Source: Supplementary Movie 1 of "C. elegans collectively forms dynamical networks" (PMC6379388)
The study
The authors grow very large populations of the nematode C. elegans on dog food agar and study how the worms move as a group, varying surface, humidity, worm density and genetically set motility, and comparing the worms with an agent-based computer model.

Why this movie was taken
It is the basic recording of a dense population on glass. Wild-type worms, kept in the dauer state by crowding, were grown for 7–10 days at 23 °C in a glass bottle; the bottom was then warmed from 23 to 25 °C, and worms climbed the inner side wall, which is filmed here. Single panel, greyscale, CCD camera with a 25 mm lens; no fluorescent marker. The worms appear to be the pale material on the darker glass (our reading of the frames). The printed clock runs from 0 to 4790 s, roughly 10 s per distinct frame; playback is 500 times real time. Scale bar 5 mm.

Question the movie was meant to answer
How are the worms distributed over the glass wall, and does that arrangement change with time?

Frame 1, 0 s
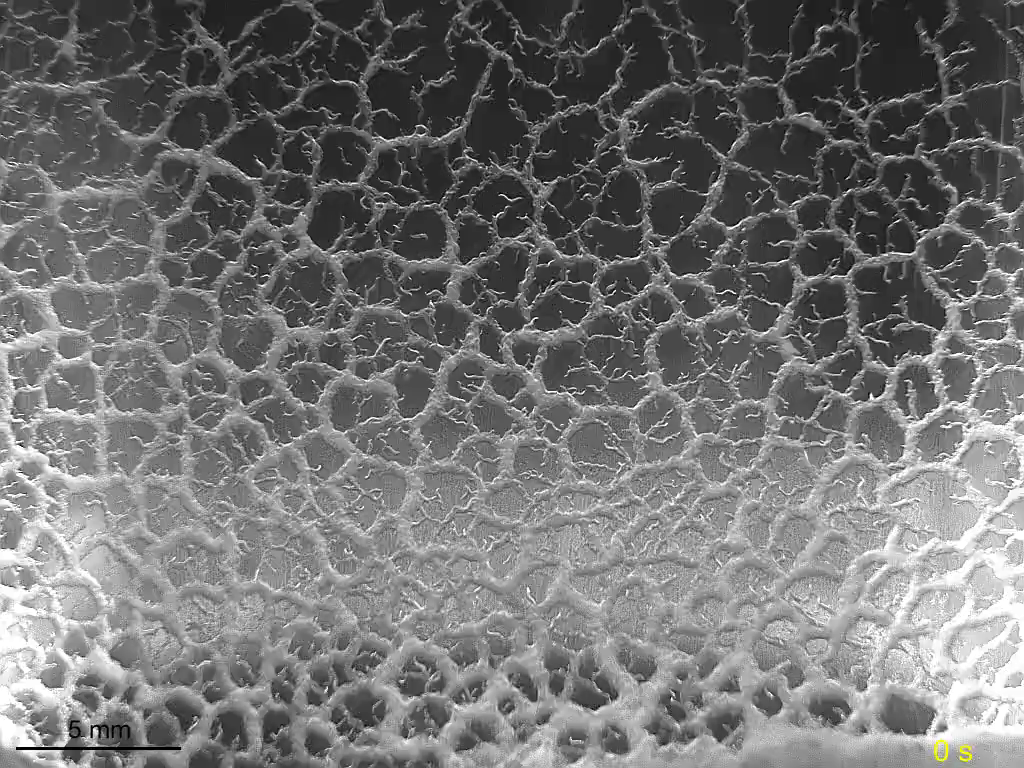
The wall carries a crowd of dauer larvae, the non-feeding, stress-resistant stage that C. elegans enters when crowded and starved. Each is roughly half a millimetre long and crawls by sending body bends, driven by alternating dorsal and ventral muscle contraction, along its length. In other work, dauers disperse readily, and a thin water film pulls touching nematodes together by capillary force. Here warming the bottle floor brought them up the glass, and the experiment asks whether such a crowd spreads evenly or organises itself, and whether that order lasts.

At time zero the worms are already organised: they are gathered into multi-worm bundles that join into a network around nearly bare compartments, mostly about 1–3 mm across, several body lengths. Fine threads projecting from the bundles are about the size of single worms or short chains, so some animals probably leave or join at the edges. Toward the floor, the likely source of climbers, the bundles are thicker and enclose smaller compartments; higher up they thin into strands with free ends, suggesting that local worm supply shapes the mesh. Capillary adhesion and alignment after contact could both build bundles, but one still frame cannot separate them, nor show whether the network is static or constantly remodelled.

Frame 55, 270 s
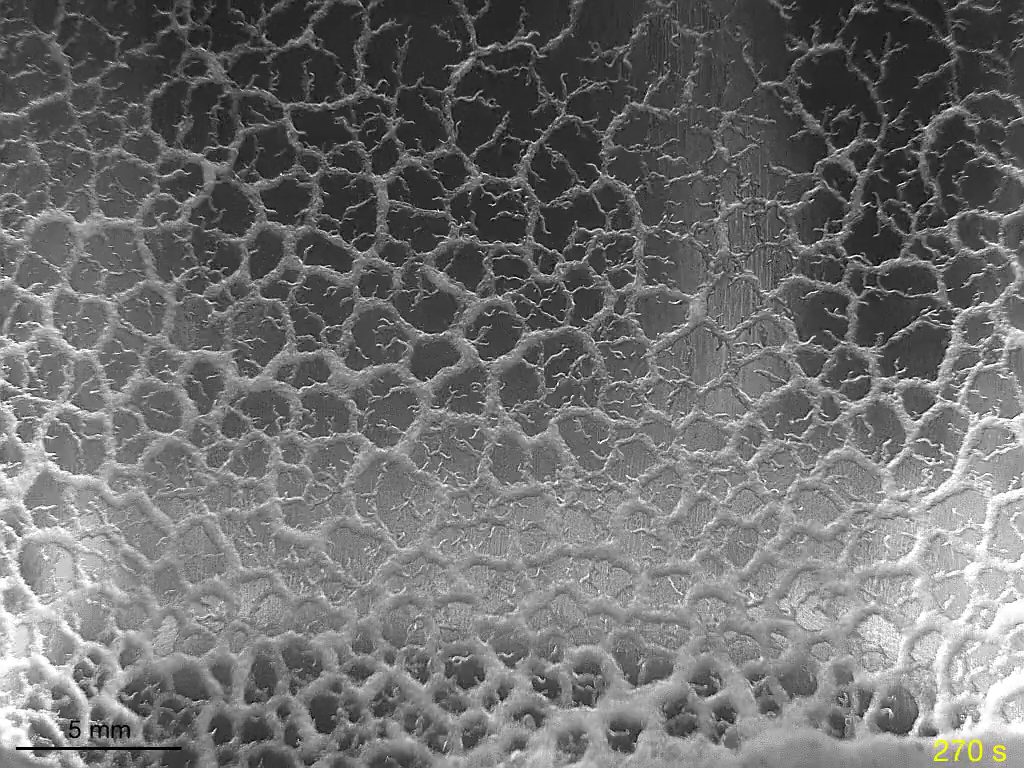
The worms are continuously rebuilding the network while keeping its overall form. By 270 s many compartments near mid-wall no longer match those at the start, yet bundles still enclose millimetre-scale spaces and remain thickest near the floor. The order is therefore dynamic, although some parts persist. Toward the right side of the wall, one compartment about 3 mm wide keeps its position and much of its outline throughout. Thin strands project into it, and from about 130 s some worms span it; by 200–270 s a strand cuts off its lower part, so partition has begun while the outer wall still stands.

The bundles themselves also move. The mesh as a whole creeps toward the floor at about 1.6 µm/s, or 0.1 mm per minute, much slower than its local rearrangement. Gravity on wet, worm-laden bundles or a downward bias in crawling could both do this. Isolated dauers on glass, in a companion recording, mostly circle, and those that could be followed gained only about 0.2 mm in a minute, so a lone worm would be slow to cross such a space. Lasting walls probably reflect worms staying in, joining or travelling along the bundle; individual exchange is not resolved. The brightened vertical strip may be a reflection or wetter glass, so its brightness does not measure worm density.

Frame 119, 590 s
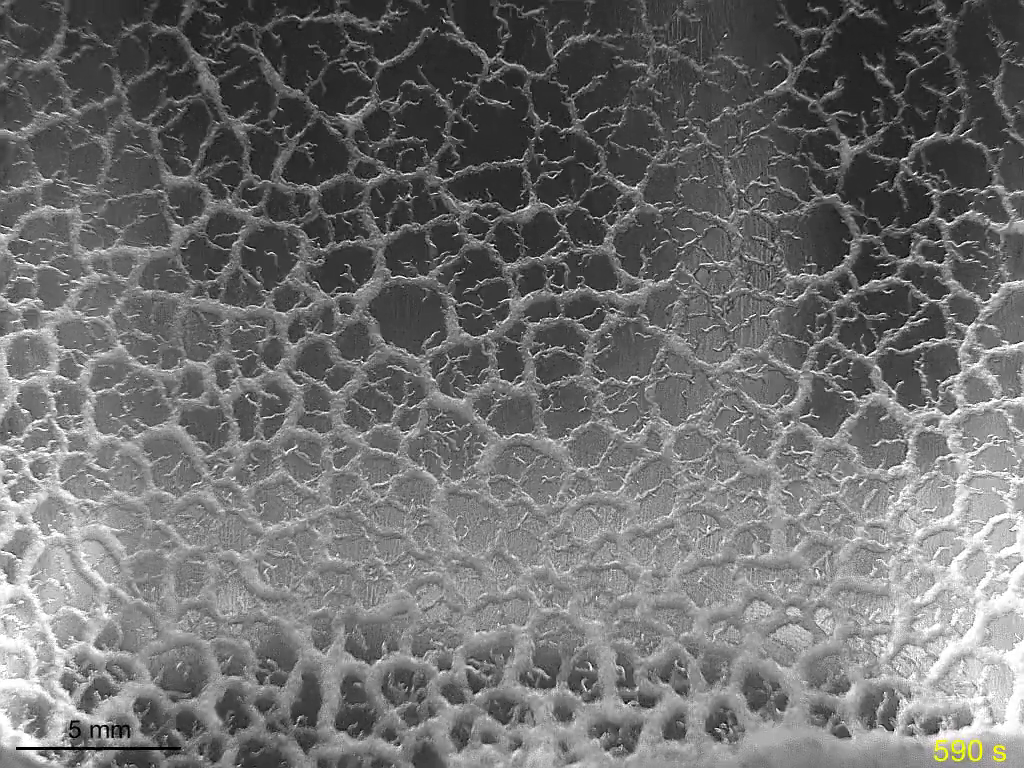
The worms keep reshaping their bundles while the network holds a roughly steady overall form. A local patch of mesh keeps about half its pattern for a minute and almost none for five, so most compartments can be followed for one to a few minutes before they are redrawn. A nearly clear, rounded space about 2.4 mm wide lies at mid-wall at 590 s, where thick bundles crossed at 270 s. Worms have already walled it off by 540 s, and its wall then shifts only slightly. The persistent compartment described earlier cannot be followed confidently to 590 s.

Bundles move slowly, usually 0.2–0.3 mm in a minute, about 0.004 mm/s, with a steady component toward the floor. That is no faster than isolated dauers progress on glass in a companion recording, so ordinary locomotion could drive it. Larger changes come from splitting, joining and thread-by-thread partition rather than from whole bundles sweeping across. The compartments show no clear overall coarsening or fading, and the thick floor bundles and finer upper strands remain. Probably worms join bundles about as fast as they leave. Capillary attraction alone would be expected to let the mesh settle or coarsen; continued motility could reopen and split it, although changing worm supply or moisture could also contribute.

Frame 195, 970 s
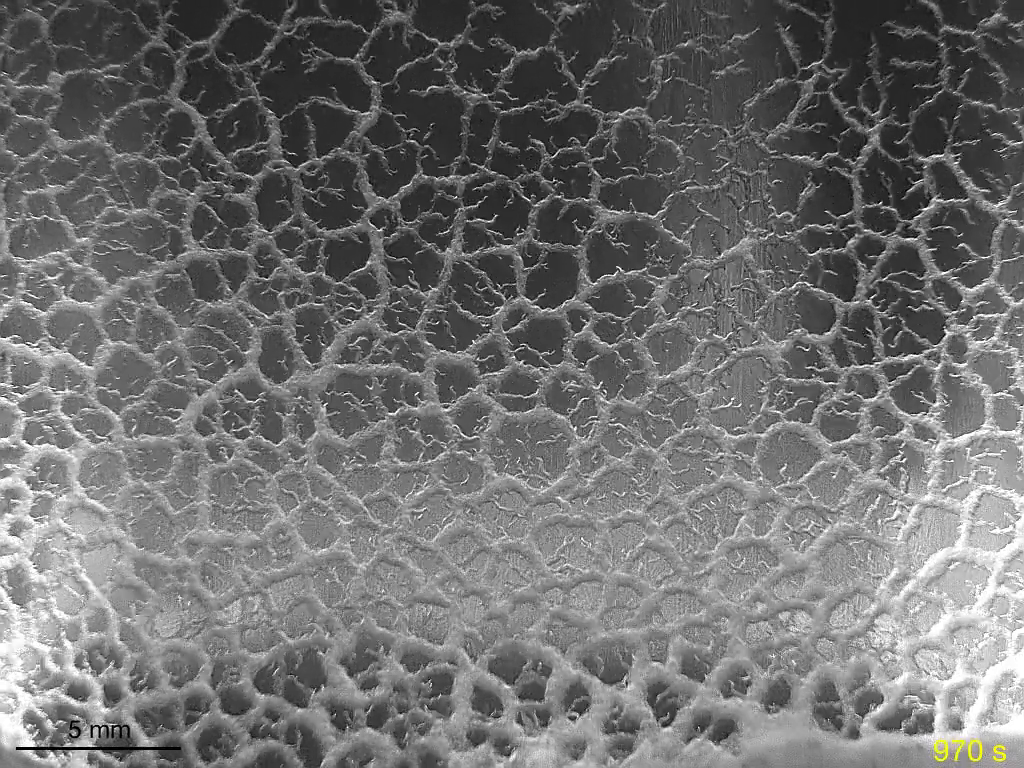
The worms keep rebuilding the network at every level of the wall, including the thick bundles near the floor. The nearly clear, rounded mid-wall space seen at 590 s is gone by 970 s, its area redrawn by other bundles and thin strands. Close to the floor, a long looped bundle gives way to differently shaped walls within one to two minutes, and the small compartments below it are also rearranged. A thick bundle is therefore not a jammed, permanent mass; its worms probably stay mobile enough to leave or shift together, though individual paths are not resolved.

The upper strands thicken, close loops and thin again without a sustained trend, and the floor-to-top gradient remains. If many more worms were climbing than descending, the wall should gradually fill. It does not visibly do so, which suggests that any climbing is roughly balanced by return. Continuing motility within bundles held by capillary attraction still fits best, but this recording does not test either force separately.

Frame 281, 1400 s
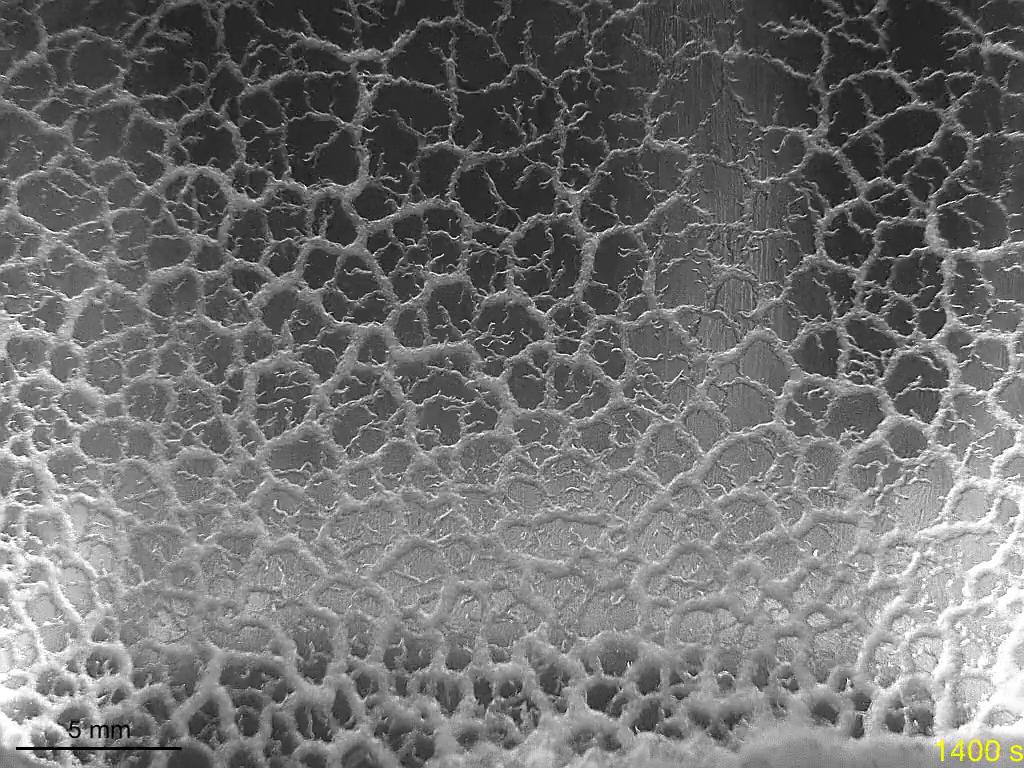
The dauers remain in a dynamic steady state: they redraw compartments, but neither fill the wall nor settle into fewer, larger spaces. Toward the left of mid-wall, thick bundles surround a rounded space about 2 mm wide that is nearly free of threads at 1330 s. It is still the same compartment at 1400 s, now crossed by fine threads, so its boundary has outlasted changes in its interior and worms have reached in from its walls. To its right, worms flatten the arched roof of a neighbouring compartment into a thick crosswise bundle by 1400 s. A bundle can thus change shape while staying one structure, rather than being assembled afresh.

Near the floor, compartments are also redrawn over one to a few minutes, while the band of thick bundles keeps roughly its height. At that rate the pattern has been renewed several times. The network still creeps toward the floor, yet the upper wall has not emptied, so worms probably also climb to resupply it, though their paths are not resolved. Dauers do not feed, so stored reserves presumably power this crawling, and 23 minutes brings no visible slowing.

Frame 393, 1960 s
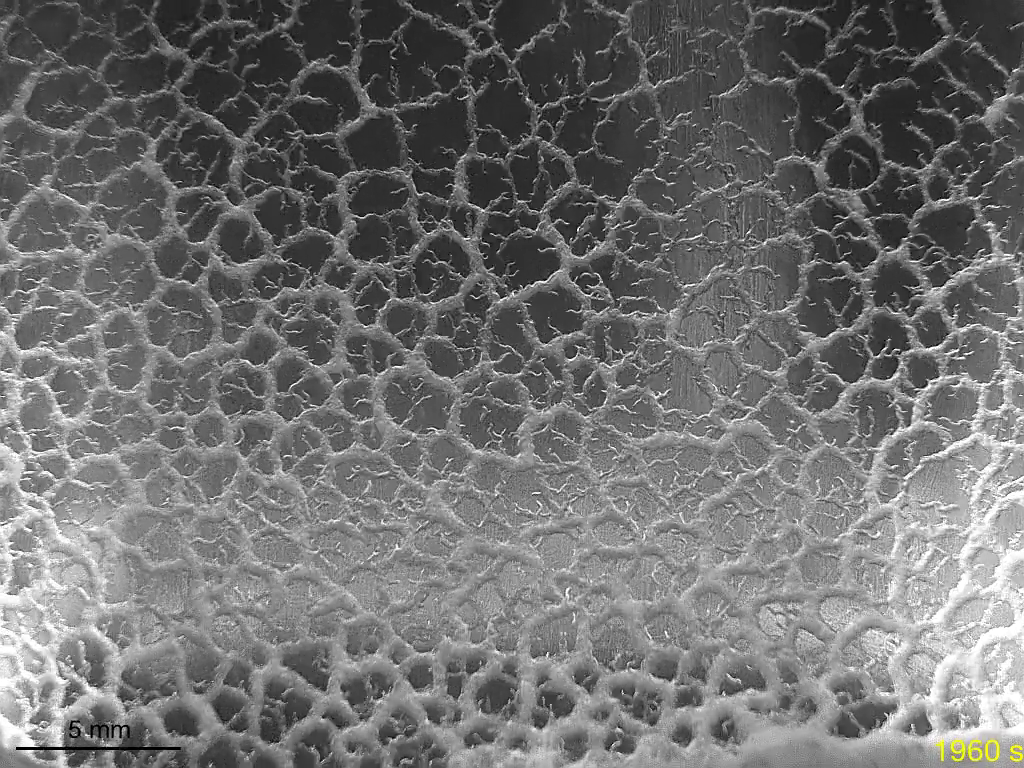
The dauers keep reshaping bundles while conserving the mesh scale. The crosswise mid-wall bundle of 1400 s can be followed without a break: worms bend it into an arch by 1500 s, and it still roofs a compartment at 1560 s, having sunk by about 0.5 mm. It had already been such a roof before it flattened, so a bundle can last several minutes while its shape and the compartment below it change. By about 1780 s I cannot recognise it, and at 1960 s a rounded space about 2.3 mm wide lies just below its old position. Individual walls are thus temporary, but spaces of 1–3 mm keep returning. That suggests a spacing set by the worms' crawling and adhesion, rather than fixed marks on the glass.

Near the floor, the pale pile that I take to be massed worms covers slightly less of the lower edge after about 1500 s, as open compartments rise from about a third to two-fifths of that strip. This small change need not mean a lasting loss of worms. Worm-sized threads still fringe most bundles, consistent with continued exchange and no obvious exhaustion after 33 minutes.

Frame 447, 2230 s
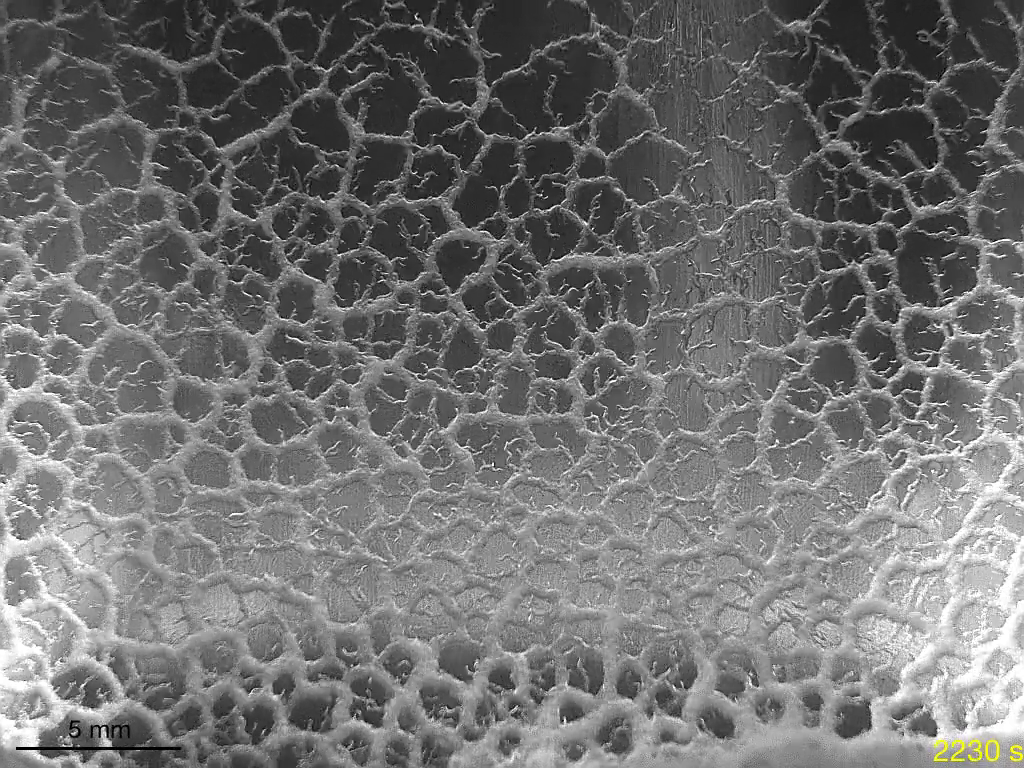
The dauers keep the network in the same dynamic steady state, and one compartment shows how its turnover can proceed. Toward the right side of the upper wall, worms surround a rounded, nearly clear space about 2.2 mm wide at 2100 s. By 2140 s worm-sized threads reach in from its edge. They lengthen and multiply by 2180 s, and at 2230 s a space remains there with an irregular, fringed outline. Worms therefore seem to invade from the walls before a compartment is redrawn, though I cannot tell whether individuals leave the bundle or only extend from it. Wall tension from capillary adhesion could round a space, while crawling outward would undo that rounding.

Elsewhere, new crosswise bundles form mid-wall, and floor compartments are again rearranged under the same thick-to-thin gradient. The bright vertical strip vanishes around 2000 s and soon returns, which favours lighting over the wetter glass suggested earlier.

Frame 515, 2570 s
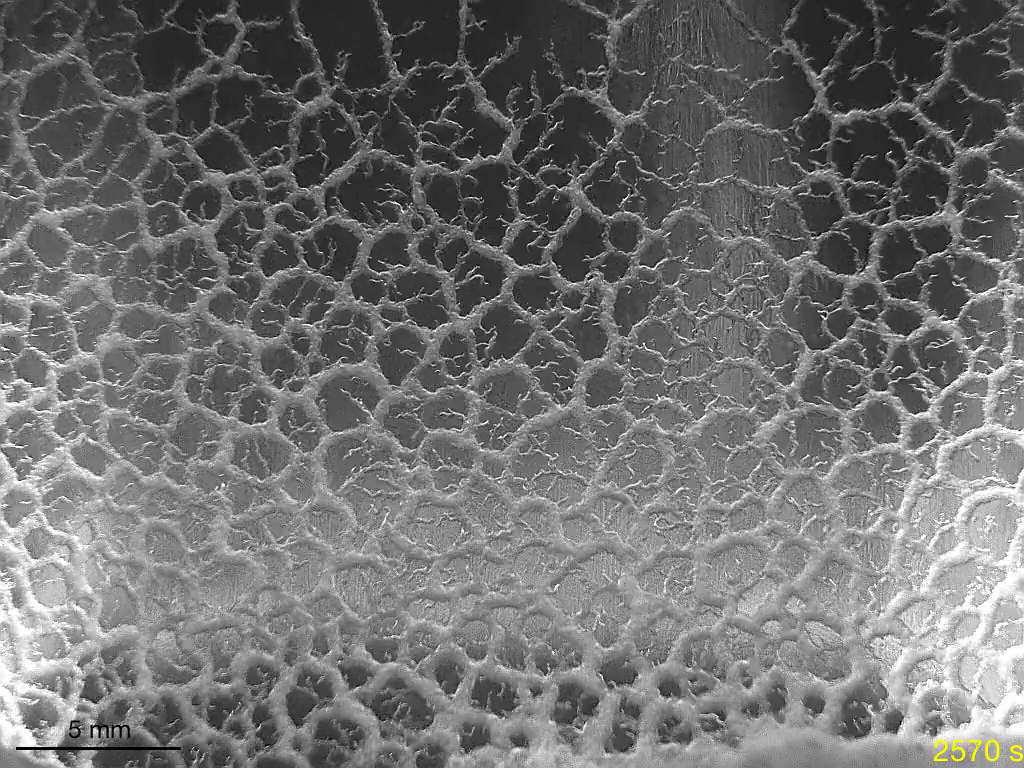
The dauers redraw the mesh again without coarsening it, but a few compartments outlast their neighbours. In the middle of the wall, worms hold thick walls around a rounded space about 1.6 mm wide from 2230 to at least 2340 s, while threads come and go inside; by 2400 s I cannot recognise it. A compartment can therefore survive some invasion, so threads reaching in need not mean it is about to be redrawn. Survival probably depends on whether incoming worms retreat or are pulled back by capillary adhesion, or bridge the gap and recruit others.

Near the top, worms leave fewer closed loops by 2570 s: strands run mainly up and down the wall, with branches ending freely on bare glass. Too few worms there to complete cross-links would explain this, but similar thinning has reversed before, so it is not yet a retreat. Floor compartments keep rearranging within their band, again with no sign of exhaustion.

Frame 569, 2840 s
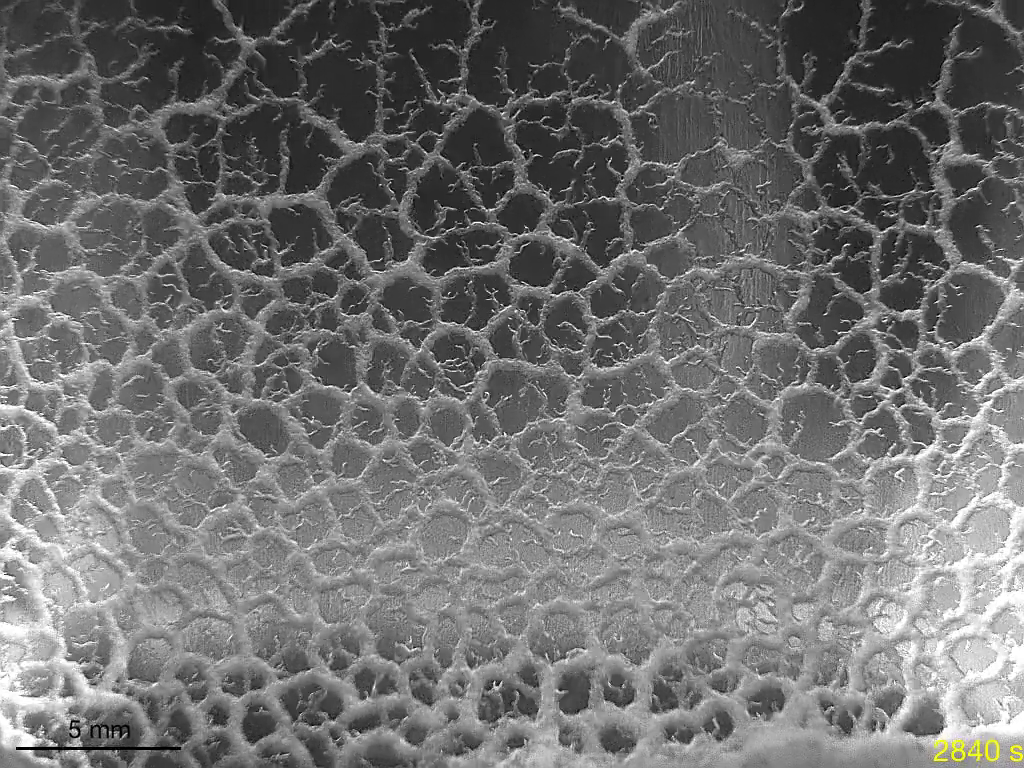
The dauers keep rebuilding the mesh. A little below the top, the upper strands close into loops again, but the uppermost 2 mm stays sparser than in the first 35 minutes, so the thinning there has not been reversed. Upper-middle bundles enclose a rounded space about 3 mm wide at 2750 s, lose that outline by 2800 s, and by 2840 s border different compartments. Free ends persist at the very top, where too few worms may be available to complete every link. The network's steady creep toward the floor would drain that edge unless enough worms climbed back to it.

Bundle lifetimes are uneven. Toward the left of the upper wall, a thick crosswise bundle about 3 mm long stays in nearly the same place from 2700 to 2840 s while worms redraw the spaces and threads beside it. Its thickness probably buffers it against losing a few worms, though exchange within it is not resolved. Near the floor, toward the right, a nearly clear compartment at 2750 s holds branching threads by 2800 s, so invasion from the walls is not confined to sparse regions. Mesh scale and gradient otherwise hold.

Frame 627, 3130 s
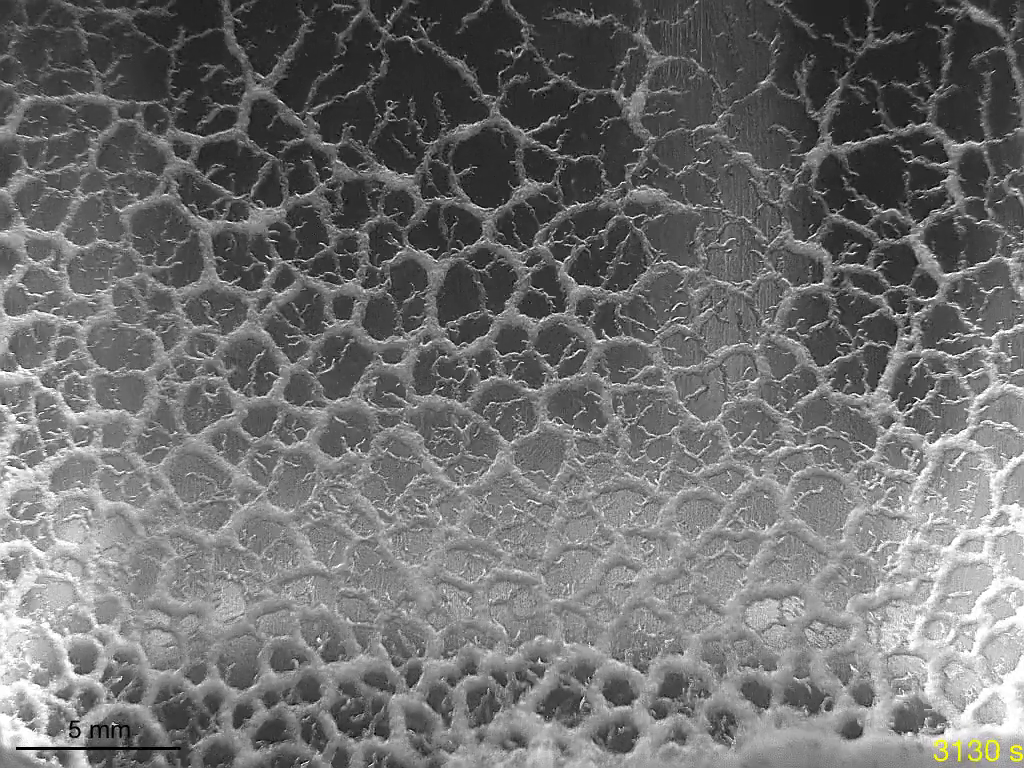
The dauers keep the network in its dynamic steady state, but some thick bundles again outlast the mesh around them. A diagonal bundle left of centre on the upper wall can be followed from 2840 to 3130 s: its line shifts and its lower end reaches farther down, while side branches and neighbouring compartments are replaced. Worms probably pass through or along such a bundle, so its course could outlive the stay of any one animal.

Thickness alone does not guarantee survival. A thick arch lower in the same region is clear at 2940 and 2980 s, but I cannot recognise it by 3040 s. To the right of the diagonal bundle, worms border a roughly triangular space at 3080 s. By 3100 s a strand has crossed it and cut off one corner, and by 3130 s that strand has thickened into the wall of a rounder space about 2.2 mm wide. The rounding thus comes at least partly from worms building a new partition; capillary tension may then have smoothed its outline. The top again has many open-ended strands, while the floor compartments rearrange within their band, with no net filling.

